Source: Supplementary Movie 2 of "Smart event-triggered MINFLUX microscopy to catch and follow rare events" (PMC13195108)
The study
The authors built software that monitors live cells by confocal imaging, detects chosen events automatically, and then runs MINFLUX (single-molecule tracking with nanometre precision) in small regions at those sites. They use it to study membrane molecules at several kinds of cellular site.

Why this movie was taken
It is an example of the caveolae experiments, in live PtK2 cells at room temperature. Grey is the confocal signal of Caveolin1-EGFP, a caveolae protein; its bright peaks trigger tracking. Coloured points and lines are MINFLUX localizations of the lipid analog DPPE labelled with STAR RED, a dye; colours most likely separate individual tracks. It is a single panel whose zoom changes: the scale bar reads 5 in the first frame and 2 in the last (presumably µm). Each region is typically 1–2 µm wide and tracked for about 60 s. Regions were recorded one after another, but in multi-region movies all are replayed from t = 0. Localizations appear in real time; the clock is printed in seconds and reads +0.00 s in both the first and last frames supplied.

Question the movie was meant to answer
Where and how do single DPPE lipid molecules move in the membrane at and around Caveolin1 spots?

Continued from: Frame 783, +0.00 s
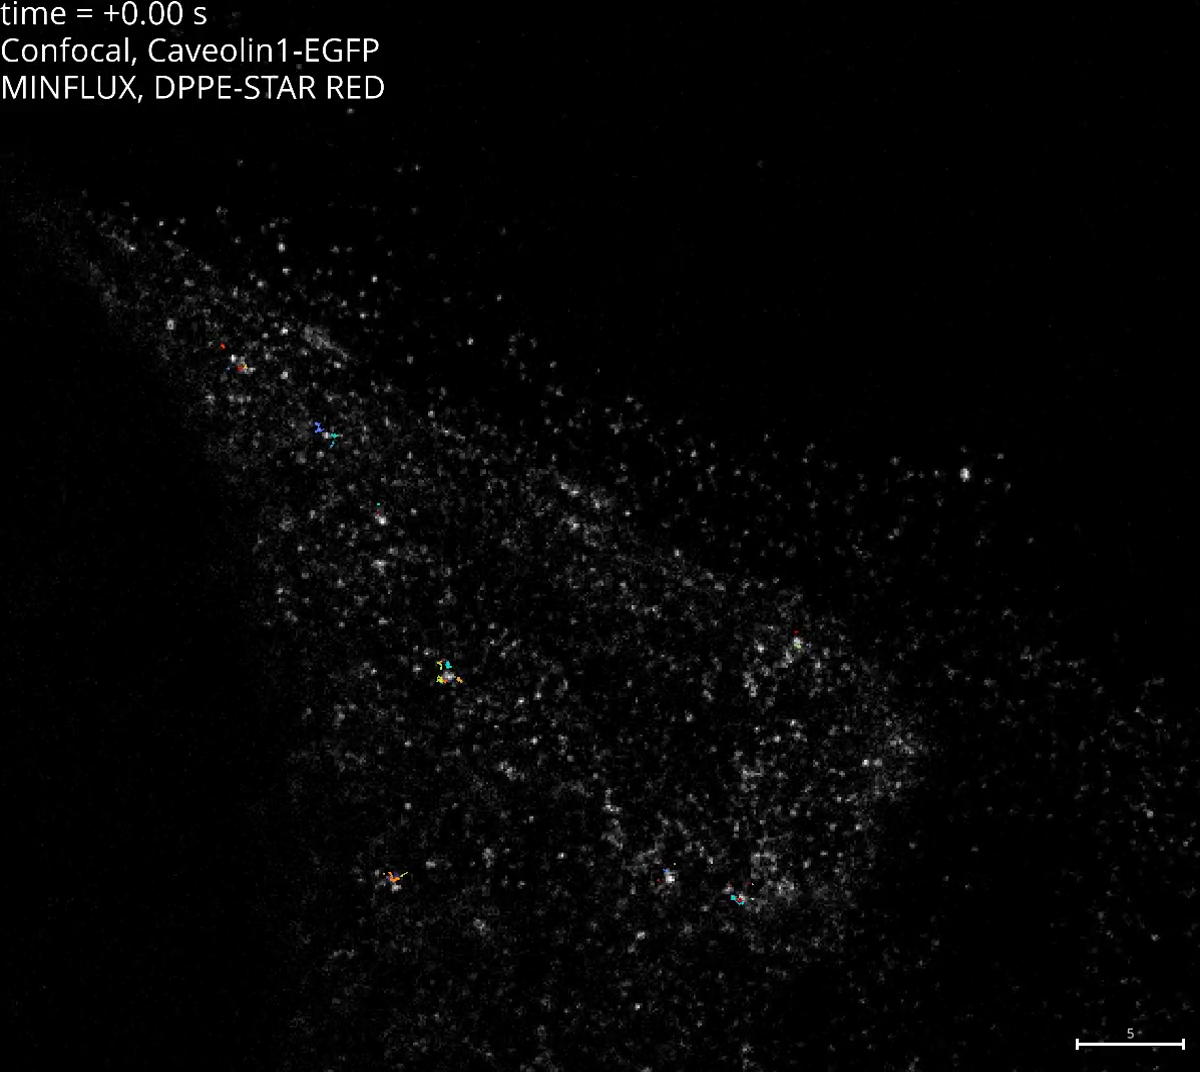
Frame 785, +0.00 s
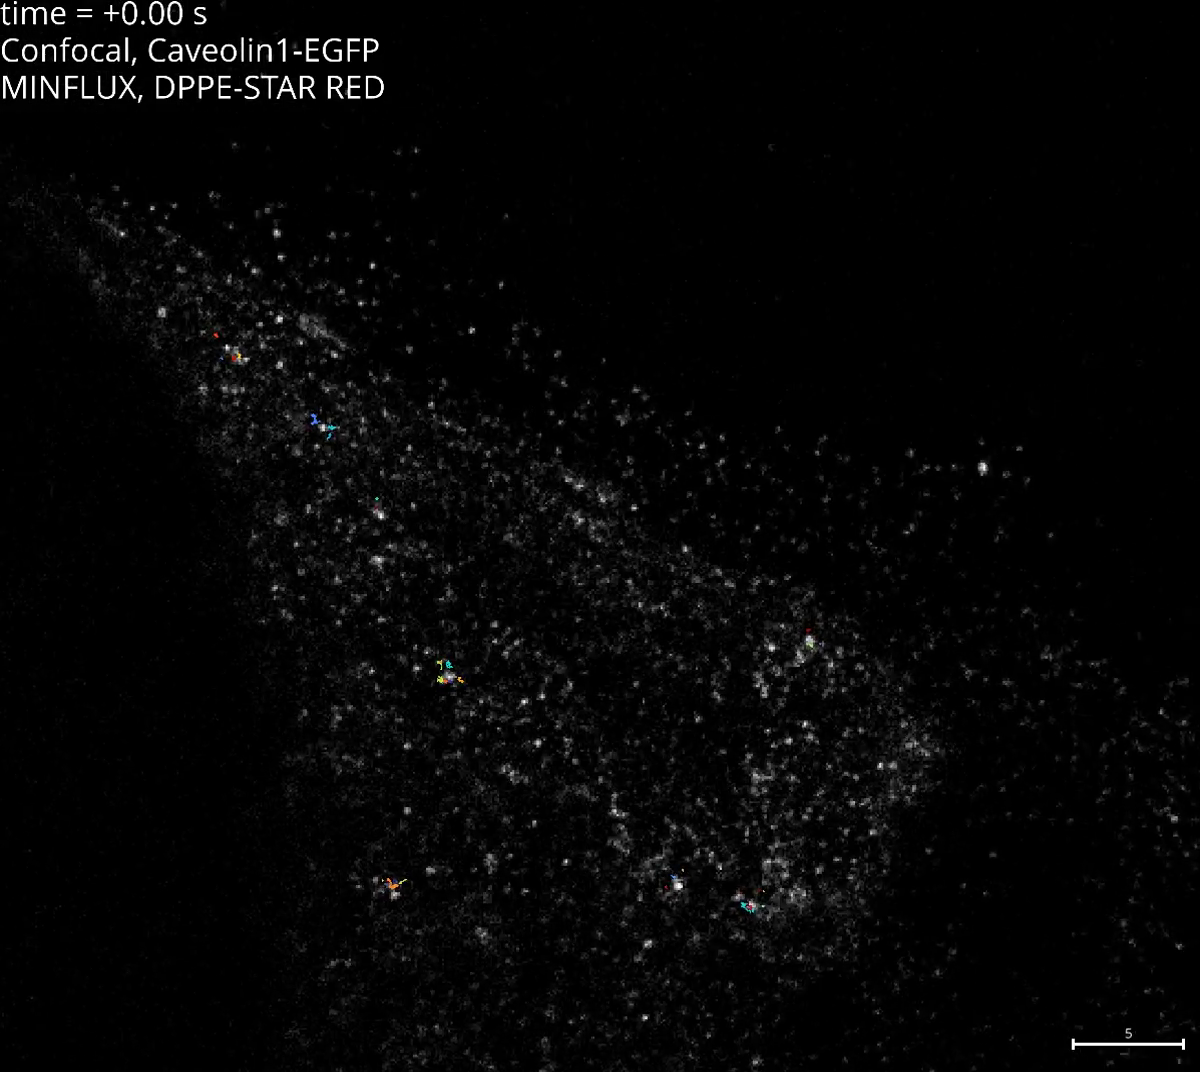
Neither DPPE nor caveolin visibly changes over this interval: the clock stays at zero, with the same opening tracks and the same confocal snapshot. All eight tracked Caveolin1-EGFP sites lie within the caveolin-rich cell body and none in the sparser zone beyond it, so caveolin-poor membrane is sampled only at the margins of each site.

The three sites toward the cell's far end show that DPPE has no single opening position relative to caveolin. At the first site recorded, the opening tracks flank the peak, about 0.4–0.7 µm out. At the second, nearest the border, one track lies at the patch's edge while another lies roughly 0.4 µm away. At the fifth, similarly coloured tracks spread roughly 0.6 µm, beside and partly over caveolin. Such variety fits lipids that can enter caveolin-rich membrane without consistently collecting there, but these opening tracks are too few and too small here to test trapping.

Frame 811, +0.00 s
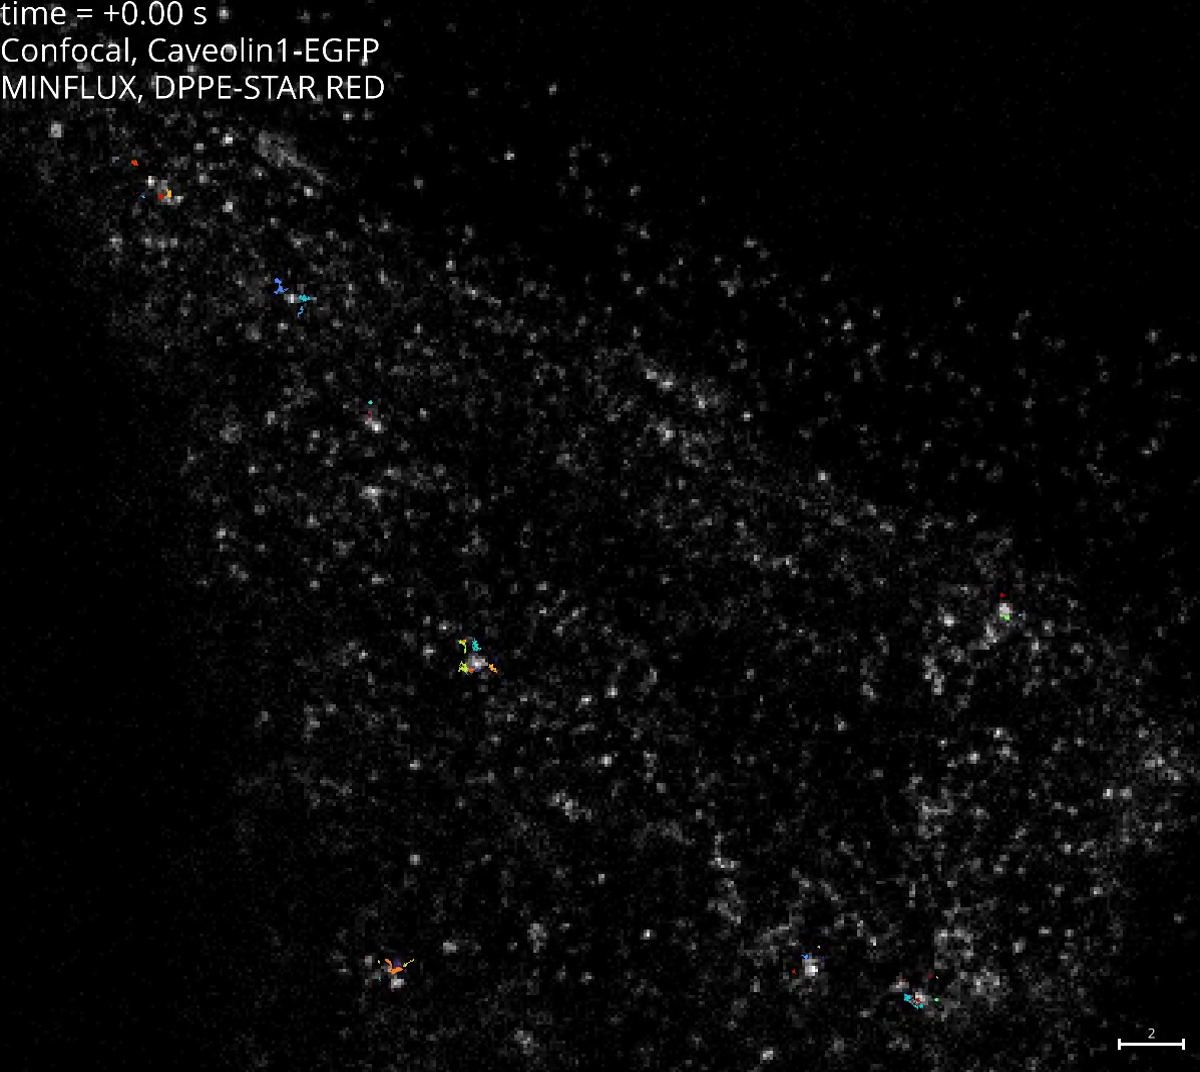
Neither DPPE nor caveolin does anything new here: the clock stays at zero while the same tracks and Caveolin1-EGFP snapshot are enlarged. The closer view does show which part of the caveolin system is being tested. DPPE was followed beside bright puncta and small bright patches, whereas a fainter, elongated Caveolin1 patch about 2–2.5 µm long, near the narrow end of the cell body, carries no tracks. That patch may be many closely packed caveolae or a membrane fold. Lipid behaviour there, and at dim puncta that could be single caveolae, remains unknown; the lack of tracks reflects site selection, not exclusion.

At the narrow end, one small track lies about 0.7 µm from the sixth site's bright punctum, on the side away from most of that site's other opening tracks, which reach 1.3 µm from it. It belongs to the same tracked region, which is about 1.2 µm wide, so the count stays at eight. It is the loose, looping track that opened that recording over caveolin-poor membrane, not a dense knot, so it shows a lipid that was moving rather than held.

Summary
Caveolin-1 builds caveolae in the PtK2 plasma membrane, and single DPPE lipids were followed for 60 s at each of eight Caveolin1-EGFP sites. DPPE showed three behaviours: wandering, near-arrest in knots about 0.05–0.14 µm wide, and confinement without arrest.

At the first site, paths crossed the caveolin by 3 s and again by 57 s. At the second, 12 µm away, a knot formed within the patch by 11 s and a path about 1 µm long crossed it near 49 s. At the third, a path ran from the peak's flank outward over 0.85 µm by 3 s, and lipids crossed the peak by 49 s. At the fourth, lipids crossed within 3 s, and by 49 s one path was crowded along the patch. At the fifth, three differently coloured knots formed within about 60 nm on the patch between 41 and 55 s. At the sixth and eighth, paths covered the caveolin while knots lay mostly elsewhere. At the seventh, few tracks were drawn and none clearly crossed the peak. Clock rewinds switch sites; the end replays all eight together. Caveolin is one snapshot, so its own movement is unknown.

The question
The movie answers partly. DPPE moves freely around Caveolin1 spots and over them at seven of eight sites, so these spots are neither general barriers nor obligatory traps. At most of these sites, tracks cover bright caveolin at least as fully as dim membrane. About 14–17% of dense knots lie over caveolin-rich membrane, which makes up about 13% of the tracked area. Arrest is thus more often seen beside caveolin mainly because there is more membrane there; caveolin shows no strong enrichment or depletion of arrest. This agrees with earlier work in which a labelled DPPE diffused almost freely in PtK2 cells [PMC4484492].

How caveolin changes DPPE speed remains open: the confocal blur hides single caveolae, projection hides entry into pits, and no diffusion measurement or caveolin-free site is shown.

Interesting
1. Some spots hold successive, differently coloured tracks, both on caveolin (fifth site, 41–55 s) and about 0.4 µm from it (third by 30 s, eighth by 8 s). Caveolae, clathrin pits or anchored proteins could be traps. I am fairly sure of the positions, not the cause. By the same measure, the companion sphingomyelin movie has far fewer dense knots, about 19 across nine sites against about 121 across eight here, so DPPE's knots depend on the probe, cell or preparation, and stuck dye is possible. Test with labelled clathrin, cell-free glass and both lipids in one cell.

2. Some lipids seem confined without stopping: in a patch about 0.15 by 0.2 µm beside the third peak, and along the fourth patch, both by 49 s. In PtK2 cells a phospholipid is held in compartments of about 0.1 µm for only 8–10 ms [PMC12597221], so these dense tracks may reflect something slower, such as curved caveolar membrane or stronger actin corrals. Confidence is low to moderate, since each is a single example. Test with actin disruption, cavin-1 loss and 3D MINFLUX.

3. Wandering paths sometimes overlap a knot without stopping, at the third site by 59 s and the fourth by 49 and 55 s. Capture may need close contact, or traps may be short-lived. Confidence is moderate for the overlap, low for the mechanism. Test with time-coded tracks, repeated visits and other lipid analogs.

